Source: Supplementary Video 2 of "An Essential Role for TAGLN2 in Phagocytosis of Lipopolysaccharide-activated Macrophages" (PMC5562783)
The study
The authors compare macrophages from wild-type mice and from mice lacking TAGLN2 (TAGLN2-/-), with or without activation by lipopolysaccharide (LPS), and test what TAGLN2 does in phagocytosis, actin dynamics and defence against bacteria.

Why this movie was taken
It is one of four matching movies (wild-type or TAGLN2-/-, without or with LPS). By file order and caption, this one shows peritoneal macrophages from TAGLN2-/- mice cultured for 24 h without LPS. Live E. coli expressing GFP were added before imaging. Left panel: GFP fluorescence (green, pseudo-coloured), reporting the bacteria. Right panel: transmitted-light view of the same field, showing cells and bacteria. Confocal microscope (FV1000). The caption says one image every 10 s for 15 min, but the clock printed in the frames runs from 0 to about 29 min 50 s; this mismatch is unexplained. No scale bar is visible.

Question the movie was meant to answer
How do unstimulated macrophages lacking TAGLN2 interact with live bacteria over time, and do they take any up?

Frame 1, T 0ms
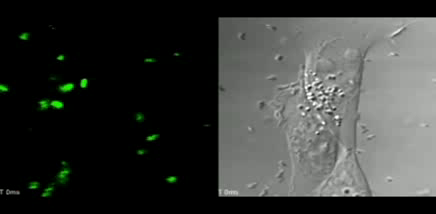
These are peritoneal macrophages, phagocytes that capture bacteria when surface receptors bind them and trigger local actin assembly. In macrophages generally, actin pushes the membrane around the particle into a cup, which closes into a phagosome that later acidifies and fuses with lysosomes. TAGLN2 binds actin, so its loss could alter spreading, protrusion or cup formation; other work reports that macrophages make little of it until LPS induces it (PMC8060441), so an effect without LPS may be small. The test is whether these unprimed cells can hold and engulf live E. coli, which GFP marks.

At the start, bacteria and macrophages have met but uptake is not evident. The large elongated body shows two nucleus-like areas, an upper one with two round nucleoli and a lower textured one, so it is probably two overlapping macrophages; a third, tapering cell lies beside them. Several GFP-positive bacteria lie at or near the irregular, fringed flank, while others sit by the opposite, smoother edge or lie free. A single frame cannot separate adherent bacteria from ones merely nearby, or one lying on a cell from one inside.

The refractile granules packed where the two cells overlap carry almost no GFP, so they are probably lipid droplets or vesicles rather than freshly eaten bacteria; older prey whose GFP has been quenched cannot be excluded. Real uptake should show as GFP moving inward and then travelling with the cell's contents.

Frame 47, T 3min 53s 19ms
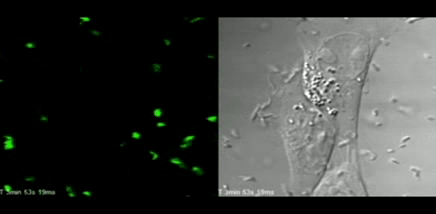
The macrophages are remodelling their edges and contents while the bacteria mostly drift or swim past, and no uptake is evident. GFP-positive rods near the cells are largely redistributed from one moment to the next, so most contacts are brief. Two last longer. A broad, blurred GFP signal lies over the tapering cell from about 1 min 23 s to 2 min 3 s and is gone by 2 min 13 s, which fits bacteria resting on the cell above the focal plane and leaving, since quenching in a phagosome would be unlikely to take only 10 s. A small GFP spot also stays on the lower cell's curved edge from 1 min 53 s to 3 min 13 s, about 80 s, then is lost from that place. That fits reversible adhesion.

A dimly fluorescent rod lies in the pocket between the cells from 2 min 43 s in nearly every image, turning and shifting, so it is probably confined there rather than firmly bound.

The fringed flank keeps changing shape and now reaches out as thin branches mostly lacking GFP, so these are probably actin-based protrusions, which would mean that losing TAGLN2 has not abolished them. The refractile granules crowd together, probably by internal transport or cell contraction, and still carry no clear GFP. A sharper border below the granules supports two overlapping cells.

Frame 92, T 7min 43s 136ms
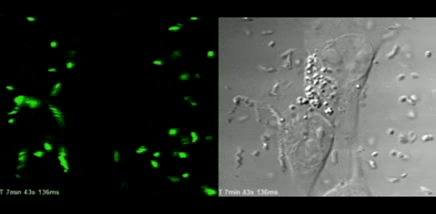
The macrophages keep remodelling while most bacteria stay mobile, and there is still no sign of uptake. Two contacts stand out because nearly everything around them is reshuffled. A straight GFP-positive rod, more than twice the usual length and so probably a filament or two cells end to end, lies along the upper cell's smooth edge from 5 min 33 s to 6 min 13 s, then is gone. GFP also lies on the tapering cell's retreating margin from 4 min 43 s to 6 min 23 s, dimming from about 5 min 13 s and brightening again from 5 min 53 s. That recovery fits bacteria shifting focus or replacing one another better than phagosomal quenching, and it vanishes by 6 min 33 s. So bacteria can attach for 40 to 100 s and still be lost.

The thin branches beyond the flank come and go, but one zigzag, mostly GFP-dark strand keeps its place for about a minute from 5 min 53 s, which favours a cell-attached fold over a swimming bacterium. GFP now lines parts of the flank and its outlying branch; similar jagged GFP appears far from any cell, so this is probably bacteria moving during the scan.

The granules shift and spread out slightly, so the crowding did not simply continue. The tapering cell draws back its leading edge by roughly two bacterial lengths, leaving narrow strands, probably by actomyosin contraction or loss of adhesion.

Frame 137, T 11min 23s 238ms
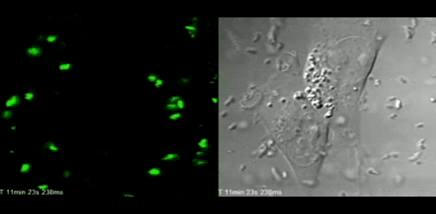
The lower macrophage keeps a broad, thin sheet with a nearly straight edge while the bacteria keep moving, and there is still no clear uptake. The GFP lining the flank at 7 min 43 s had almost all gone 10 s later, so those bacteria were probably swimming past during the scan.

Beyond the flank, a thin branched strand persists from about 9 min 3 s to 10 min 13 s, bending and joining a second piece as it goes, and is GFP-dark along nearly all its length. Lasting that long while most bacteria are redistributed every 10 s, it is probably a membrane fold or ruffle at the margin of the lower cell's sheet. Two of the folds now look like rounded loops with GFP-positive bacteria in or beside them. They could be ruffles or early cups; a real cup would have to persist and carry its GFP inward.

The tapering cell withdraws its body steadily and leaves the field by about 10 min, so only fine strands toward the upper cell remain, which fits contraction and release of adhesion with retraction fibres left behind. The granules hold their general position without gaining clear GFP. Cell retraction and edge remodelling thus persist without TAGLN2.

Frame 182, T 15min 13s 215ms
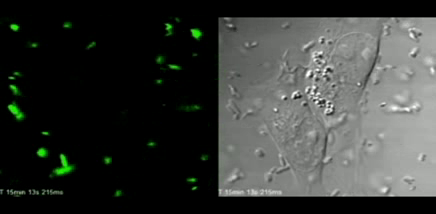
The macrophages are redistributing their granules while their borders stay largely in place, and there is still no evident uptake. The compact granule mass gradually loosens into smaller clusters, which argues against steady crowding and fits vesicle transport along the cytoskeleton or slight relaxation of the cell. The clusters stay almost free of GFP. A border running from them toward the gap is now clearer, supporting two overlapping cells.

By 11 min 53 s the outlines beyond the flank form a long wavy strand, which lasts to about 12 min 53 s and straightens as it does so. Bacteria occupy a small loop at its end until about 12 min 3 s, then GFP is lost there without moving into the cell, so the early-cup reading looks unlikely. The strand itself is GFP-dark along most of its length and persists for a minute, which favours a membrane fold of the lower cell over a moving bacterium. The latest outline there is star-shaped and GFP-dark, which fits a ruffle or retraction fibres.

GFP-positive rods visit the lower cell's straight edge between about 13 min 53 s and 15 min 13 s, but their arrangement changes and the edge is nearly free of them at 14 min 13 s, so these are mostly successive visitors. Away from the cells, bacteria begin to form multi-rod clumps from about 13 min 43 s.

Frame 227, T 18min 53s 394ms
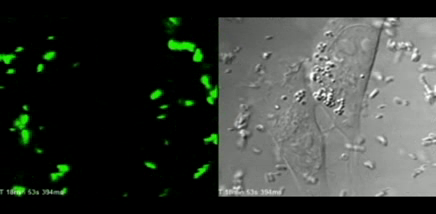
The upper macrophage begins to part from the lower one where they meet, while bacteria, now often in clumps, still show no clear uptake. The crease between the cells widens from about 16 min 43 s, and by 17 min 43 s a lens-shaped space has opened beside the lower cell's curved edge. Thin strands span it, probably retraction fibres or membrane folds left as the edges contract. The granules stay GFP-dark.

The junction holds bacteria for longer than a passing visit. After GFP crosses it at 15 min 43 s, a GFP-positive cluster sits between the two granule groups in every image from 15 min 53 s to 16 min 23 s. Other GFP lies lower along the crease by 16 min 33 s and is gone from there at 17 min 3 s. This fits brief trapping between the cells and escape along the crease; the loss is too quick for gradual phagosomal quenching, and no GFP enters either cell.

Clumps near the lower cell and far from both cells suggest that bacteria are sticking together or settling, not that macrophages gather them. Beyond the flank, a wavy, mostly GFP-dark strand persists from about 17 min 3 s to the end of this interval, bending all the time; bacteria touch it at 18 min 13 s without defining it. That supports a membrane fold at the lower cell's margin.

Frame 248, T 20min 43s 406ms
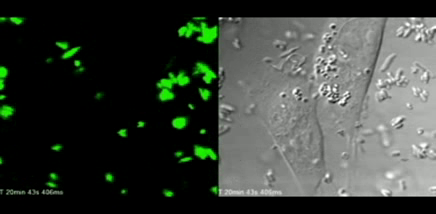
The cell junction now offers the best candidate for lasting contact. A GFP-positive clump first stays beside the upper cell's granule-side border from 19 min 23 s to about 20 min 13 s, shifting toward the junction before it is lost from that spot. From 20 min 3 s, GFP is present between the two granule groups in every image, bright at first and dim since 20 min 33 s, where a rod is visible by transmitted light. One bound or wedged bacterium would explain this, and the dimming could be a focus change. The GFP has not travelled inward, so uptake remains unproven, and the granules still show no clear GFP.

The strands spanning the lens-shaped space have largely disappeared, leaving finely textured cytoplasm or membrane there. Meanwhile the upper cell's granules have started to shift away from the lower cell, so its rear is probably retracting.

The E. coli increasingly form clumps, many beside the upper cell's smooth edge, but the clumps keep rearranging and some float out of focus, which argues against firm capture. Beyond the flank, a bent, GFP-dark strand persists for about a minute, and a bacterium sits at its corner from 19 min 33 s to 20 min 3 s and then leaves. The strand outlasts the bacterium, so it is probably a fold of the lower cell's sheet.

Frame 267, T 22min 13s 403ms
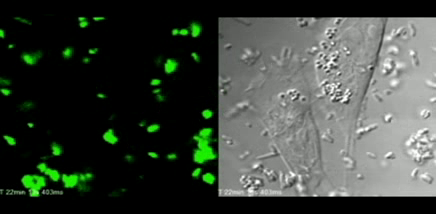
A bacterium is probably held at the cell junction. A rod with weak GFP is seen at nearly the same spot in almost every image of this interval, turning between lying along and across the gap, and it is now brighter than at 20 min 43 s. Staying put while changing direction fits a bacterium tethered at one point or wedged between the cells. The recovery of GFP argues against phagosomal quenching and favours a focus change. A longer GFP-positive rod or chain lay across this spot at 21 min 23 s, so an exchange of bacteria remains possible. The GFP has not moved inward with the granules, so this fits adhesion or trapping better than uptake.

The two macrophages meanwhile move apart from both sides: the lower cell draws the upper part of its curved edge and its small granule group away, and the upper cell's granules continue to shift the other way. Fine strands are left at the contact, probably as contraction and loosening adhesion pull the edges apart. The granules stay GFP-dark.

The E. coli build a large clump far from the cells, and others collect at the lower cell's straight edge and far end. Clumping away from the macrophages suggests bacterial aggregation or settling, and the cell has not visibly wrapped those at its edge.

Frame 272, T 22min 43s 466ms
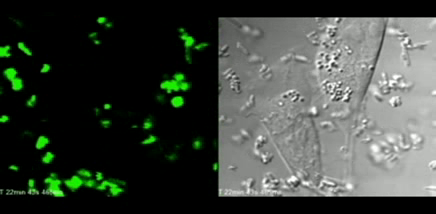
The macrophages barely change over these 30 s, but the junction now loses its bacterium. GFP there fades to a faint trace by 22 min 23 s, a short rod lies slightly displaced at 22 min 33 s, and the old spot is empty now, while other bacteria lie farther along the gap. The rod had been there for more than two minutes, so it was held, but reversibly: it ends by fading and displacement within the gap, and nothing shows it moving into either cell. The granules stay GFP-dark.

The clearest lasting contact is now at the far end of the lower macrophage's straight edge, where a GFP-positive clump stays throughout and more bacteria gather beside it. That fits adhesion, but it could also be settling: another group lingers for about 20 s beside the upper cell without clearly touching it.

The large distant clump blurs and loses most of its GFP while its bacteria remain visible by transmitted light, so it has probably shifted out of the confocal plane.

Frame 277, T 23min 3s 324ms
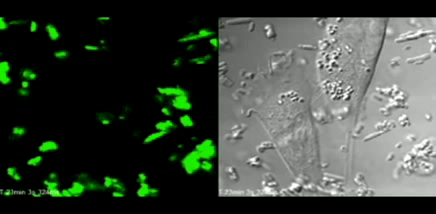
The macrophages hold their overall shape and granule positions over these 20 s, while bacteria keep collecting around them without visible uptake. In the gap just below the upper cell's granules, two pale, rounded bodies now coincide with weak GFP. They are probably out-of-focus bacteria; bacteria in early phagosomes could look similar, but the signal sits in the gap, has not moved inward, and is not at a constant spot from one time to the next.

The lower macrophage's straight edge now ends in a small hook. That could be a slight edge retraction or fold, or a passing bacterium. Short wavy lines, mostly GFP-dark, also appear along that cell's thin upper margin, so it may be starting to ruffle. At its far end the GFP-positive clump persists but its neighbours rearrange, so adhesion remains possible and engulfment unshown.

The large distant clump is sharp, bright and bigger again, as expected if it returned to focus, though new bacteria may have joined. Since it forms away from the cells, bacterial aggregation or settling still explains it best.

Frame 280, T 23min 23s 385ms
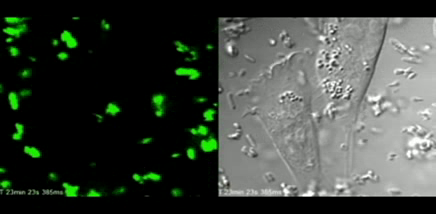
The lower macrophage is probably ruffling its upper margin. Over 20 s the scattered outlines there join into a beaded, scalloped border that follows the cell's rim and is almost entirely GFP-dark, with at most one bacterium on it. That shape fits an actin-driven fold of a thin sheet better than debris or swimming bacteria. The hook at the straight edge is now a small, GFP-dark branched tip, probably also cell membrane.

In the gap below the upper cell's granules, one of the pale bodies has resolved into a compact, bright GFP-positive cluster of rods, so that one was bacteria out of focus. The other remains as a pale, GFP-dark crescent just under the granules, beside the cluster. It had already been there before the cluster came into focus, so it is probably a thickened fold at the upper cell's rear margin rather than a phagocytic cup, though a shallow cup cannot be excluded. A GFP-positive chain lay along the junction 10 s ago and has gone. A pale oval without GFP now appears nearby in the lower cell: possibly a vacuole or an out-of-focus bacterium, but not evidence of uptake. The granules stay GFP-dark.

The large distant clump has shrunk again, so it is loosely held together or moving through focus.

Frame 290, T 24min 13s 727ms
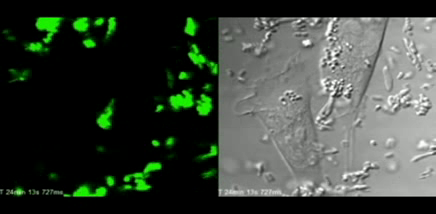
The upper macrophage keeps a compact group of bacteria at its rear: a GFP-positive cluster stays just below its granules in every image for 50 s. This is shorter than the contact of more than two minutes seen at the junction earlier. The cluster then stretches into a tapering bundle reaching back to the granules while its bulk shifts away, further into the gap. That fits rods tethered to the cell tip, or to each other, better than passing visitors. But the movement is outward and the granules stay GFP-dark, so engulfment is still not shown.

The lower macrophage's scalloped border remains for most of this interval. A GFP-positive group passes just beyond its upper end at 23 min 43 s and moves off, and the border is still a clear, GFP-dark wavy line at 24 min 3 s before fading at 24 min 13 s. Having lasted about a minute independently of that group, it is probably a true ruffle that is now flattening. The hook lengthens into a GFP-dark, curved strand still joined to the cell's corner, probably a retraction fibre or fold.

The pale oval shifted and vanished within 20 s, so a vacuole now looks unlikely. Beside the upper cell, bacteria clump, then drift outward without being captured.

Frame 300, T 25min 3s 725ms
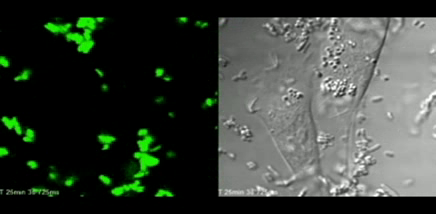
The bacterial cluster was not being held by the upper macrophage. Within 10 s of the last note its tapering link to the granules is gone, and the rods remain together as a compact GFP-positive block in the gap. They then shift toward the lower cell and now sit against its curved edge, so they probably cling mainly to each other. Other rods visit the tip briefly, and two small GFP spots now lie at the upper cell's margin beside its granules, too new to call binding or uptake.

Two other masses are growing. One gathers beyond the lower cell's upper margin, near the upper cell's granule-side border, and has held its place since 24 min 53 s. The other lies near the upper cell's trailing strands and now lengthens into a column alongside them. Adhesion is possible for both, as is bacterial aggregation.

The lower macrophage's curved border sharpens, probably as its edge contracts or thickens. Its GFP-dark hook shortens into a branched tip, which fits retracting membrane. Edge remodelling continues without visible engulfment.

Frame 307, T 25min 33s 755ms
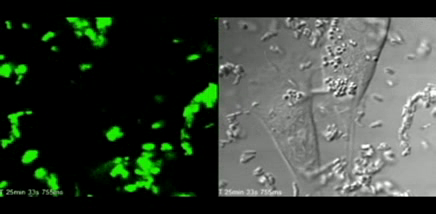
The E. coli are sticking to one another more convincingly than to the macrophages, and uptake is still not evident. The compact block resting on the lower cell's curved edge stays there for 10 s, then drifts back into the gap still bunched, so that contact was not firm adhesion. The two GFP spots at the upper cell's margin leave within 10 s. Far from both cells, a long bent chain of bacteria moves in, which fits self-adhesion. One dim rod stays put on open substrate throughout, so stillness alone cannot show capture by a macrophage.

A GFP-positive clump holds at the lower cell's far end for 20 s, with a weak haze over the cell beside it. The haze is probably out-of-focus bacteria, though some could be under or inside the cell.

A straight, GFP-dark strand now bridges the two granule groups. It is probably a membrane fold or tether, but a bacterium outside the confocal plane is possible. The hook shrinks to a faint remnant; GFP-positive rods pass near its place, but it was a GFP-dark extension of the same cell corner for well over a minute, so retracting membrane remains the best reading.

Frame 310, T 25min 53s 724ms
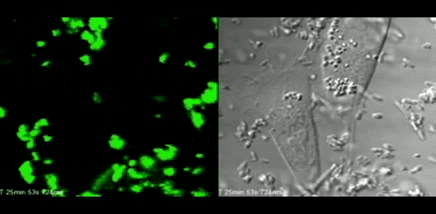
Both macrophages keep their positions while bacteria rearrange around them, and none is visibly taken up. The straight strand bridging the granule groups is gone within 10 s. Angled rods cross the gap instead, with bright GFP near them, and the branched outline there now has weak GFP. I called the bridge probably a membrane fold or tether; passing bacteria partly outside the confocal plane now look more likely.

At the lower cell's far end, the haze becomes an oblique band matching a row of rods beside the cell tip. This supports out-of-focus bacteria over bacteria inside. The GFP-positive clump there persists, so adhesion remains possible.

The block in the gap stays bunched, and the long chain shifts outward and is then replaced by an angular bunch, probably the same bacteria folding together. Another group now reaches the lower cell's straight edge, but contact is too new to call binding.

Faint, GFP-dark strands reappear along that cell's upper margin, fitting continued ruffling. Its granules stay GFP-dark.

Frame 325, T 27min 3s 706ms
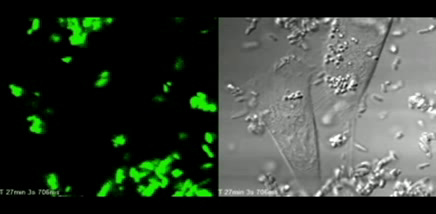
The E. coli are joining into larger aggregates beside nearly stationary macrophages, and engulfment is still not evident. Separate GFP-positive groups around the upper cell's trailing strands merge into one irregular mass. A second large mass stays beyond the lower cell's upper margin for the whole interval, first close to the upper cell's granule-side border and by the end drawn back from it, so it is not anchored to that border. Another clump holds its place for 70 s on open substrate near the lower cell, so bacteria can settle without a macrophage holding them.

The block in the gap also stays put for 70 s, longer than before, so it may be snagged on the substrate or the trailing strands. At the lower cell's straight edge, a group remains but keeps changing shape, fitting loose adhesion; its GFP stays outside the edge.

Fine lines now fan across the contact zone between the cells, probably folds or actin bundles in a thin sheet. Along the lower cell's upper margin, a wavy strand lasts from about 26 min 23 s, GFP-dark apart from spots that come and go on it, so it is probably a ruffle that bacteria touch. GFP-positive rods lie against the upper cell's granule-side border from 26 min 53 s, but the granules stay GFP-dark.

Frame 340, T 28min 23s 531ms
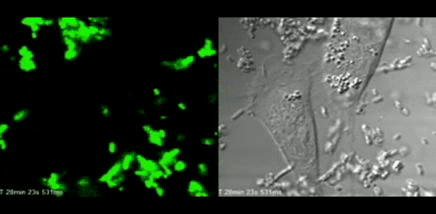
The E. coli keep exchanging between loose aggregates, but one mass stays close to both macrophages. A GFP-positive lobe has kept its position since about 27 min 23 s while the mass around it grows. The lobe lies roughly two bacterial lengths outside the upper cell's granule-side border, beyond the lower cell's thin upper margin, and only the mass's outer part reaches the upper cell. That fits bacteria sticking to each other or settling at least as well as adhesion. No GFP crosses the border and the granules stay GFP-dark, so no uptake is evident. The rods at the granule-side border have left by 27 min 23 s.

Other contacts prove temporary. The block in the gap breaks up within 30 to 40 s, so my suggestion that it was snagged holds only weakly. The group on the lower cell's straight edge leaves by 27 min 53 s, while the clump at its far end remains. The mass by the trailing strands thins at 27 min 43 s and refills by 28 min 3 s, probably through bacteria moving or shifting focus.

Two dim rods stay fixed on open substrate throughout, again showing that persistence alone is not capture. The lower cell's scalloped upper margin is still visible and mostly GFP-dark at 27 min 33 s, then fades, consistent with brief ruffling.

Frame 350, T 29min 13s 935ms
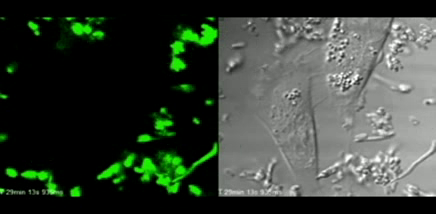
The macrophages hold their shape and granule positions while their longest-lasting bacterial neighbours loosen, so these look more like loose aggregates than the start of engulfment. The GFP-positive lobe beyond the lower cell's upper margin stays bright until 29 min 3 s, then shrinks to a faint haze within 10 s as the mass around it thins. Because bacteria are still visible there by transmitted light, some have probably moved out of the confocal plane. Such a quick loss is not what gradual quenching in phagosomes would give, and no GFP has moved into either cell.

The clump at the lower cell's far end also breaks up, leaving branched chains largely outside the straight edge. The mass near the trailing strands still touches the curved edge, so adhesion remains possible there. Along the upper cell's smooth side, clumps merge and then rearrange into a column, again favouring bacterial self-aggregation.

Blurred, GFP-dark folds at the lower cell's upper margin fit continued ruffling. The granules stay GFP-dark, so no uptake is evident.

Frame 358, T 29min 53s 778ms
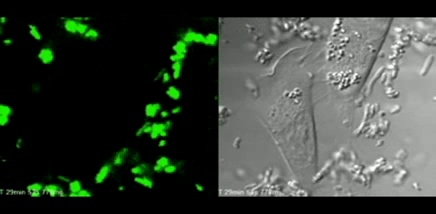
The lower macrophage is probably ruffling its upper margin again. A long, curved strand is clear there by 29 min 43 s and keeps its shape at 29 min 53 s. It is GFP-dark along its length, which favours an actin-supported membrane fold over bacteria, although one end reaches a GFP-positive clump. The clump has not been wrapped.

The mass by the trailing strands thins, yet its inner end stays against the lower cell's curved edge near the tip. That fits adhesion better there than elsewhere, but GFP remains outside the edge. The long GFP-positive chain beyond it drifts off by about 29 min 33 s, and the group in the gap rearranges without moving into either cell.

The granules stay in place and GFP-dark. Through this last image, these TAGLN2-lacking macrophages remodel their edges and meet many bacteria without clear uptake. One optical plane could miss internalised bacteria. In the matching wild-type movie, bacteria instead line the cell margins and stay there, so the cells here hold bacteria less well; one field of each cannot show that TAGLN2 loss is the cause.

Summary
Macrophages capture bacteria when surface receptors bind them and local actin assembly wraps membrane around them; TAGLN2, an actin-binding protein, is missing here. At 0 min, motile GFP-positive E. coli surround two overlapping, granule-filled macrophages with a tapering cell beside them. The tapering cell draws back steadily and leaves the field by about 10 min, with only strands left behind. The compact granule mass loosens by 15 min and ends as separate groups in the two cells. From about 17 min a lens-shaped space opens between them; from about 19 min the upper cell retracts by roughly two bacterial lengths while the lower cell recoils slightly. Thin, GFP-dark folds that last about a minute or more keep reshaping the lower cell's margin, so ruffling persists without TAGLN2. Bacteria clump from about 14 min and more strongly from 20 min. Contacts on the tapering cell (1.4–2 and 4.7–6.4 min) and at the junction (15.9–16.4 and 20–22.4 min) last from 30 s to over two minutes, then end. GFP never clearly moves inward.

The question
These unstimulated TAGLN2-/- macrophages meet bacteria repeatedly but hold few, and I see no clear uptake. Only about 9% of the GFP-positive area is still GFP-positive 50 s later, against 51% in the matching wild-type movie, where rods line the cell margins to the end. The difference is in retention, before any engulfment. It need not follow from TAGLN2 loss: LPS-treated TAGLN2-/- cells keep 44% (LPS-treated wild-type 79%), each figure is one field, and resting macrophages reportedly make little TAGLN2 until LPS induces it (PMC8060441). Uptake outside the optical plane, before imaging, or followed by GFP quenching cannot be excluded.

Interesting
First, E. coli become more numerous and clumped, often away from the cells: the GFP-positive area rises from about 2% to 10% of the field. Clumps also appear late in the wild-type movie, so they do not need the mutant cells. Settling, growth, bacterial adhesins or serum agglutination could contribute. Imaging bacteria alone, with and without serum, and using adhesin mutants would separate these.

Second, bacteria touch these macrophages but let go. Type 1 fimbriae are known to slow E. coli release from macrophages and so raise uptake (PMC4700443), so poor binding on either side could explain it. I am confident of the pattern in this field, unsure of the cause. Many more fields, Z-stacks with outside-only antibody staining, and opsonised bacteria would test it.

Third, the refractile granules split and regroup while staying GFP-dark. Later, each group moves with its own cell, so much of the separation is probably passive carriage; the earlier loosening may be transport. They are possibly lipid droplets or lysosomes. Lipid and lysosome dyes and nocodazole would help.

